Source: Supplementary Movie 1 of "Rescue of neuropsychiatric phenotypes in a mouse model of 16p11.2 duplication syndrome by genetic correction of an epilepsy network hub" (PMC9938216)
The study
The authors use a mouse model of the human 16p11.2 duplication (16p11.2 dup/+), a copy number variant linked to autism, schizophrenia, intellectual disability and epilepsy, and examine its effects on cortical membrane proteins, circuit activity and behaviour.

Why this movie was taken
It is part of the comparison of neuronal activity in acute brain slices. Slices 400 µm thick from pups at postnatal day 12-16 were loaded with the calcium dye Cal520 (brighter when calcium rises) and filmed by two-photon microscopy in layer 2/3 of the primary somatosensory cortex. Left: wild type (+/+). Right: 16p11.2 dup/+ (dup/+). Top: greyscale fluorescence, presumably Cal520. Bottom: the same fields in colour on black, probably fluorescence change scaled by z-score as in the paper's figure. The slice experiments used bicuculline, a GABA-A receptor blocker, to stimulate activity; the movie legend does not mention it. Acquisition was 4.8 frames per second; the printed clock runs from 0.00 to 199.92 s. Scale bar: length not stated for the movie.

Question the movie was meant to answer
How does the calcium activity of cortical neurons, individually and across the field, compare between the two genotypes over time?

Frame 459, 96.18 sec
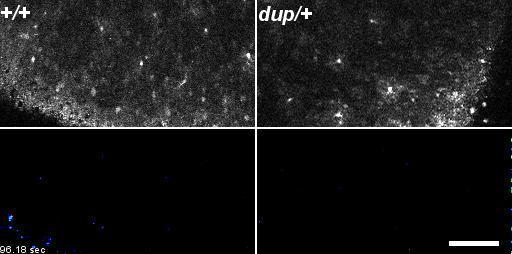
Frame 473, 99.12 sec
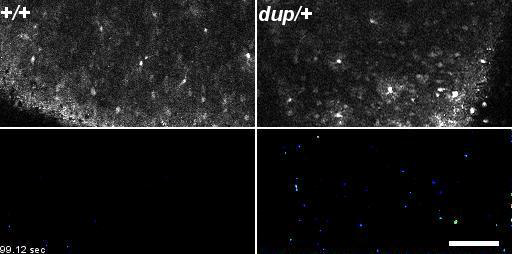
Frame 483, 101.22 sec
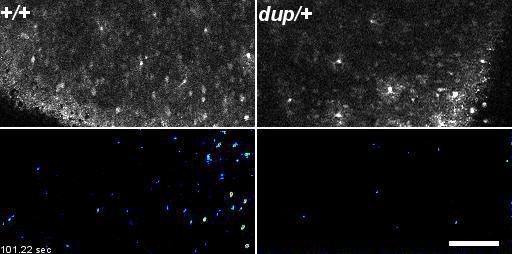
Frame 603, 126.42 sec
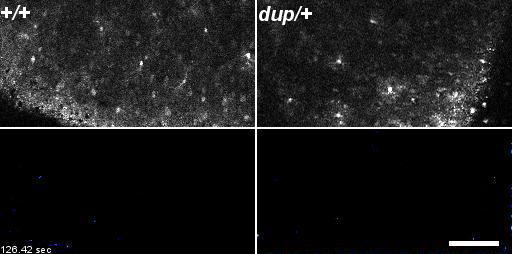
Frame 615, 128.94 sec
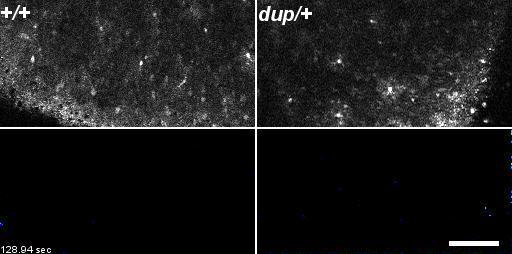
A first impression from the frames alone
Dup/+ bursts are rarer but recruit more cells more strongly. Seen: dup/+ somata brighten strongly across the field at 97.02 s, while wild-type bursts at 31.08, 101.22, 157.92 and 187.32 s are sparser and weaker. The notes give nearly 90% of responsive somata and a doubled median in dup/+, against 35-45% and a 0.35-0.4 rise in wild type, with six against nine bursts. Inference: the difference could lie in the gain of recurrent excitation rather than in how readily a burst starts. Brighter diffuse background in wild type, loading, depth, and a z-score denominator inflated by nine bursts could all contribute.

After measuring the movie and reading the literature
Duplication slices fire rarer but stronger bursts
In one pair of brain slices the 16p11.2-duplication slice had fewer bursts than the wild type (6 against 9), but far more of its cells lit up strongly; the paper already reports this across slices, and why it happens was not tested in the movie.

What this movie cannot show comes first. It has one slice per genotype and no voltage or synaptic record, so the proposed cause, stronger recurrent excitation rather than easier burst initiation, is untested here.

The observation itself is in the pixels. There are nine wild-type and six dup/+ bursts in 200 s, a count too small to establish a rate difference alone. The firm part is brightness: averaged over bursts and neuropil-corrected, 35 of 95 dup/+ cells rise by more than half of baseline, against 5 of 100 wild-type cells. The rise is larger in absolute grey levels too, so background dilution is not the reason, and gain, saturation and repeated frames look clean. The coloured panels exaggerate the contrast.

That more cells take part is true of the whole field: 28-42% per wild-type burst against 59-65% in dup/+, or 22-31% against 43-46% after neuropil correction. But several measurements limit it. The right edge of the wild-type field is recruited as often as dup/+, though more weakly; depth-matched, neuropil-corrected medians are equal; and dup/+ responses shrunk to a third give the wild-type fraction. Numbers of response-picked spots are similar. Averaging six bursts to find weak responders narrows the corrected gap to 45 of 100 against 54 of 95, but leaves the raw gap at 66 of 100 against 91 of 95. Amplitude, position and true recruitment are therefore mixed, and the movie does not separate them fully.

Longer recovery does not explain the size: dup/+ bursts after about 19 s exceed twice the wild-type bursts after 20-30 s, on two matched dup/+ bursts.

Everything observed is in the source paper. Fig. 3 and Supplementary Fig. 4 report larger peaks, more co-active cells, shorter delays and fewer network events in somatosensory slices, 7 against 8, recorded blind in bicuculline. The paper's glutamate data in cultures favour stronger excitatory drive. Yet rate is unchanged in cultures and visual cortex, so rarity and size need not share a cause. Movie 2 repeats the larger event but not the rarity. The nearest other work I opened, on disinhibited cultures, predicts more frequent bursts with stronger excitation, which does not simply fit.

One useful question remains: with cells chosen by z-score and events by a 20% threshold, does co-activation still differ after matching amplitude? It needs the per-slice data.

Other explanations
Not mutually exclusive.
1. Longer recovery makes dup/+ bursts bigger. Against: after 18.9 and 19.7 s dup/+ fields rise 13.5 and 12.1 units; wild-type bursts after 20-30 s rise 4.5-5.7. Within fields size does not follow interval (rho -0.19, n=8; 0.40, n=5; weak power). 2 matched dup/+ bursts only. As main cause: 10%.
2. Background, loading, depth, z-score. Brighter background and z-score do not account for it (absolute rise and dF/F). Loading, tissue health and depth below the cut surface are untestable in one slice each: 20% for this pair; unlikely for the paper's blinded multi-slice result.
3. Field position. Wild-type field rise grows from 2.5 to 10.2 units left to right; recruitment at its right edge matches dup/+. Against as full explanation: 90th percentile there still 0.56 v 1.7-2.1. Substantial part of this pair's recruitment gap: 50%.
4. Threshold coupling. For: scaling dup/+ responses to one third gives 35% recruited, as in wild type; averaging six bursts narrows the corrected gap from 32 v 48% to 45 v 57% (45 of 100 v 54 of 95). Against: a gap remains, and with raw traces it does not narrow (43 v 70% becomes 66 v 96%; 66 of 100 v 91 of 95). Explains all of the gap: 15%; part: 50%.
5. Altered intrinsic excitability or calcium per spike: untested, 30%.

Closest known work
Nearest: PMC9938216 (source, opened): the same movie and claim, quantified over slices; nothing in the observation is left as new. PMC3795681 (opened, keyword passages): cortical cultures in bicuculline plus simulations; bursts nearly all-or-none, rate set by excitability and adaptation; no 16p11.2, and stronger model excitability gives more frequent bursts. PMC9098610 (opened, keyword passages): bicuculline epileptiform events in layer 2/3 of Lis1 mutant slices, P14-16; lower frequency and higher amplitude of spontaneous EPSCs but slower propagation; different gene, field potentials. PMC8131375 (abstract only): human dopaminergic neurons with 16p11.2 changes; network hyperactivity in the deletion. Left as a question only: whether the co-active count is independent of amplitude.

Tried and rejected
Saturation, repeated frames, unequal display gain and background dilution as full explanations. Recovery interval as main source of size. Isolated single-cell events outside bursts: none above 5 SD in either field; the detector recovered 93 of 100 and 88 of 95 implanted 6-SD events, so events of that size are absent, smaller ones not excluded. The paper's shorter dup/+ half-width is not seen in this pair (median decay half-time of picked cells 1.26 s in both); different measure and 0.42 s sampling, so not pressed. My first draft leaned harder on threshold coupling; a check weakened it.

